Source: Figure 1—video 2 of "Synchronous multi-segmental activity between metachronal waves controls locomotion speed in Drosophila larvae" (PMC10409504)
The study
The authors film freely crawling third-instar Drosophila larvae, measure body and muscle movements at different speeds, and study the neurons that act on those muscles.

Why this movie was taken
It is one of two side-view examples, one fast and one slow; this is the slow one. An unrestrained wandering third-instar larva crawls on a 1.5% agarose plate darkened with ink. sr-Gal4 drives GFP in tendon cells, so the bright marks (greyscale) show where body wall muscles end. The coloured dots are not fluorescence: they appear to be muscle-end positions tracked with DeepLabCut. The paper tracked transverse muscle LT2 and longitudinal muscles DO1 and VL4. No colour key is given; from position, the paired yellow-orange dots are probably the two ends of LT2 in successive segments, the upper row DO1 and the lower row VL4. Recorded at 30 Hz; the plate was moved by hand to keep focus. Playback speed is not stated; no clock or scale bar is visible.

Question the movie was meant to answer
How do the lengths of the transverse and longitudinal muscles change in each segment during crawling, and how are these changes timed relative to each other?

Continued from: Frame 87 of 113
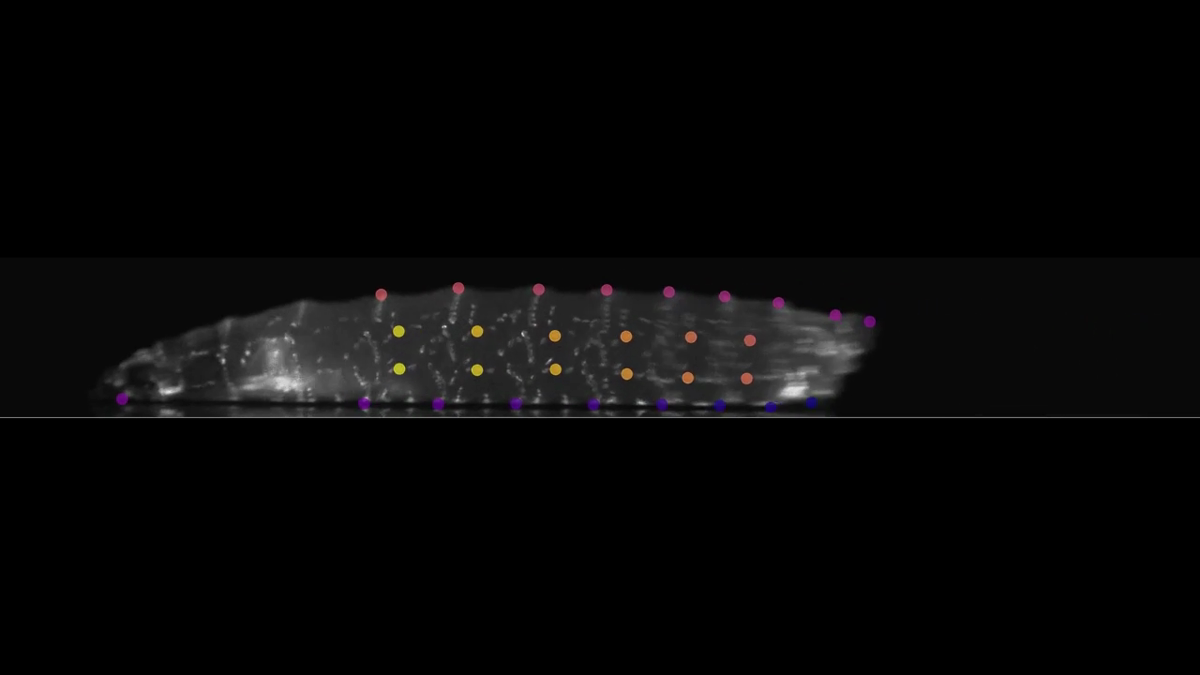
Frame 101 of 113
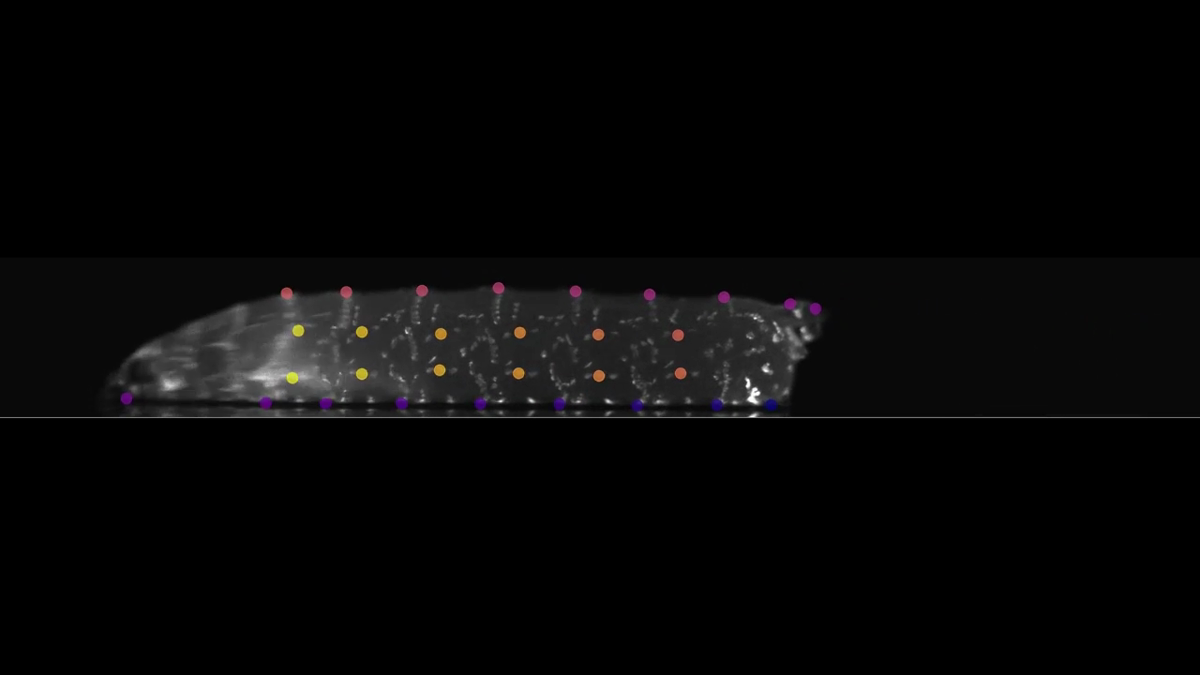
The larva sends its third longitudinal wave from tail to front abdomen, with LT2 lengthening ahead of it and shortening behind. The tail, planted by about frame 89, holds as segments re-lengthen in turn. At the trough, dorsal spacing is down about 40% and ventral about 50–55%. In mid-abdomen the dorsal side shortens one to two frames before the ventral but the two recover together, so VL4 probably has a briefer, deeper contraction than DO1.

LT2 lengthens by 20–35% in all six segments by frame 89, then levels off. It peaks near frames 90–93 at the rear but 96 in front, then falls about 14–24% by frame 101. Transverse shortening is therefore body-wide but slightly graded, earliest behind the wave: its midpoint spreads over only about three frames, against more than ten for longitudinal re-lengthening. Between frames 96 and 101 rear LT2 shortens at steady longitudinal spacing, which rules out local stretch. The dorsal wall there falls by about half to most of LT2's change, so active contraction and lower internal pressure both remain possible.

The head stays anchored while the thorax compresses. The front abdominal wall advances past viscera that hardly move, leaving them behind before the next reach.

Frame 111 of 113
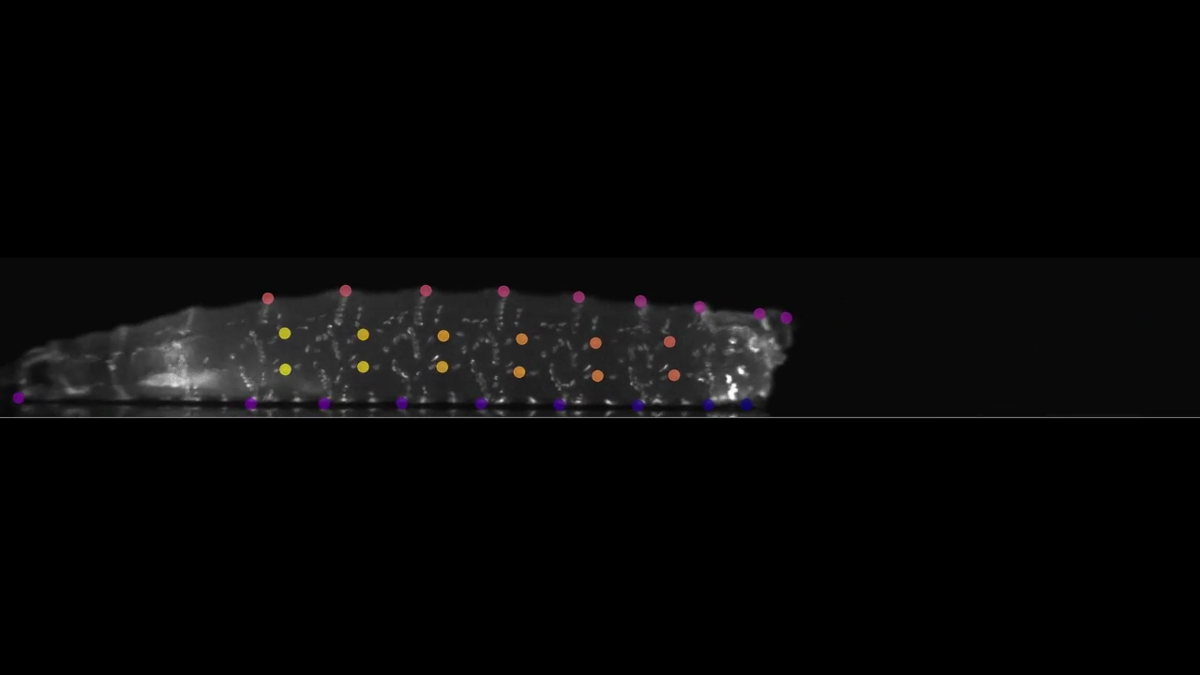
The larva releases its third wave at the front, reaches forward, and starts shortening its tail before the reach ends. The foremost tracked segment re-lengthens by about 20–30%, mostly by frame 103, probably as DO1 and VL4 relax. The head then creeps until about frame 106 and shoots forward by more than a segment length by frame 110, and viscera slide past nearly stationary thoracic tendon cells.

LT2 shortens another 15–25% in all six segments, mostly before the head's fastest advance, then levels off. Mid-abdominal height and longitudinal spacing barely change, which again favours shared transverse contraction, probably helping press fluid and gut forward.

From about frame 104 the rear shortens gradually: dorsal spacing falls by up to 20%, while ventral spacing falls mainly at the very tail, so DO1 probably leads again. LT2 stays short, as in the earlier start. The quiet gap I described at frame 51 is therefore not fixed: here reach and tail shortening overlap.

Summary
The larva crawls forward by passing longitudinal contraction from tail to head, probably by recruiting and releasing DO1 and VL4 segment by segment, while its fluid-filled body couples one muscle group to the other. It finishes one wave as the movie opens, makes three more, and begins another. Full waves start at the tail around frames 13–15, 48–51 and 82. The tail is planted by about frames 24, 57 and 89, and the front abdomen shortens last. At the trough, three or four segments are short together. The front then re-lengthens, the thorax compresses, and the head reaches, mainly near frames 8–13, 39–43, 71–75 and 107–110.

LT2 follows the same cycle but in all six tracked segments nearly together. It lengthens as the tail is pulled in, plateaus around frames 23–31, 57–61 and 89–96, shortens as the wave reaches the front, and stays short through the reach. Muscle activity itself is inferred from length.

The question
The movie answers the length and timing question clearly for this larva. DO1 and VL4 spacing falls by about 40–60% in a sequence that takes about ten frames to cross six segments. LT2 shortens by about 40–50% between its extremes, with its midpoints spread over only one to three frames: long during much of the longitudinal wave, short between waves. Earlier work described transverse muscles contracting after longitudinal ones segment by segment (PMC6572865); here LT2 is far more synchronous, with only a slight tail-to-head delay in the third wave's shortening. A frame seems to be missing about every ninth, so long intervals are slightly underestimated.

The cause is only partly answered. LT2 changes at steady longitudinal spacing, which rules out local stretch. The dorsal wall often moves as far as LT2 in the foremost segment, so inflation and deflation by fluid can explain much there. In mid-abdomen it usually moves half as far or less, which favours shared transverse contraction. In the companion fast example the cycle lasts about half as many frames and LT2 shortens less, by about 17–30%, but one larva per speed cannot establish a rule.

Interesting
1. Dorsal spacing falls before ventral in every segment and wave, by about two frames in the front four segments, whereas ventral spacing recovers sooner mainly at the front. The dorsal marks lie about a quarter segment farther back, which explains only about half a frame. VL4 may contract later and more briefly, or substrate grip may delay ventral movement. I am fairly sure of the timing, less of the cause. Calcium imaging of both muscles, on and off a substrate, would separate these.

2. Viscera slide past nearly stationary thoracic tendon cells during each reach. Head and tail motion are coupled in a piston model of crawling (PMC9199175), and in the first full wave the head advances about half a segment with the tail pull. In the next two it hardly moves during the strong pull although the viscera slide forward. The reach may therefore need active head extension and transverse squeezing more than tail push. I am confident of the sliding, tentative about the cause. Silencing transverse motor neurons while tracking gut and head would test it.

3. The last tail shortening overlaps the head reach, whereas an earlier one followed a pause, and LT2 stays short in both. Wave initiation may be flexibly coupled to the reach and separate from LT2 release. One overlap is weak evidence; many cycles across speeds, with motor neuron imaging, would test it.

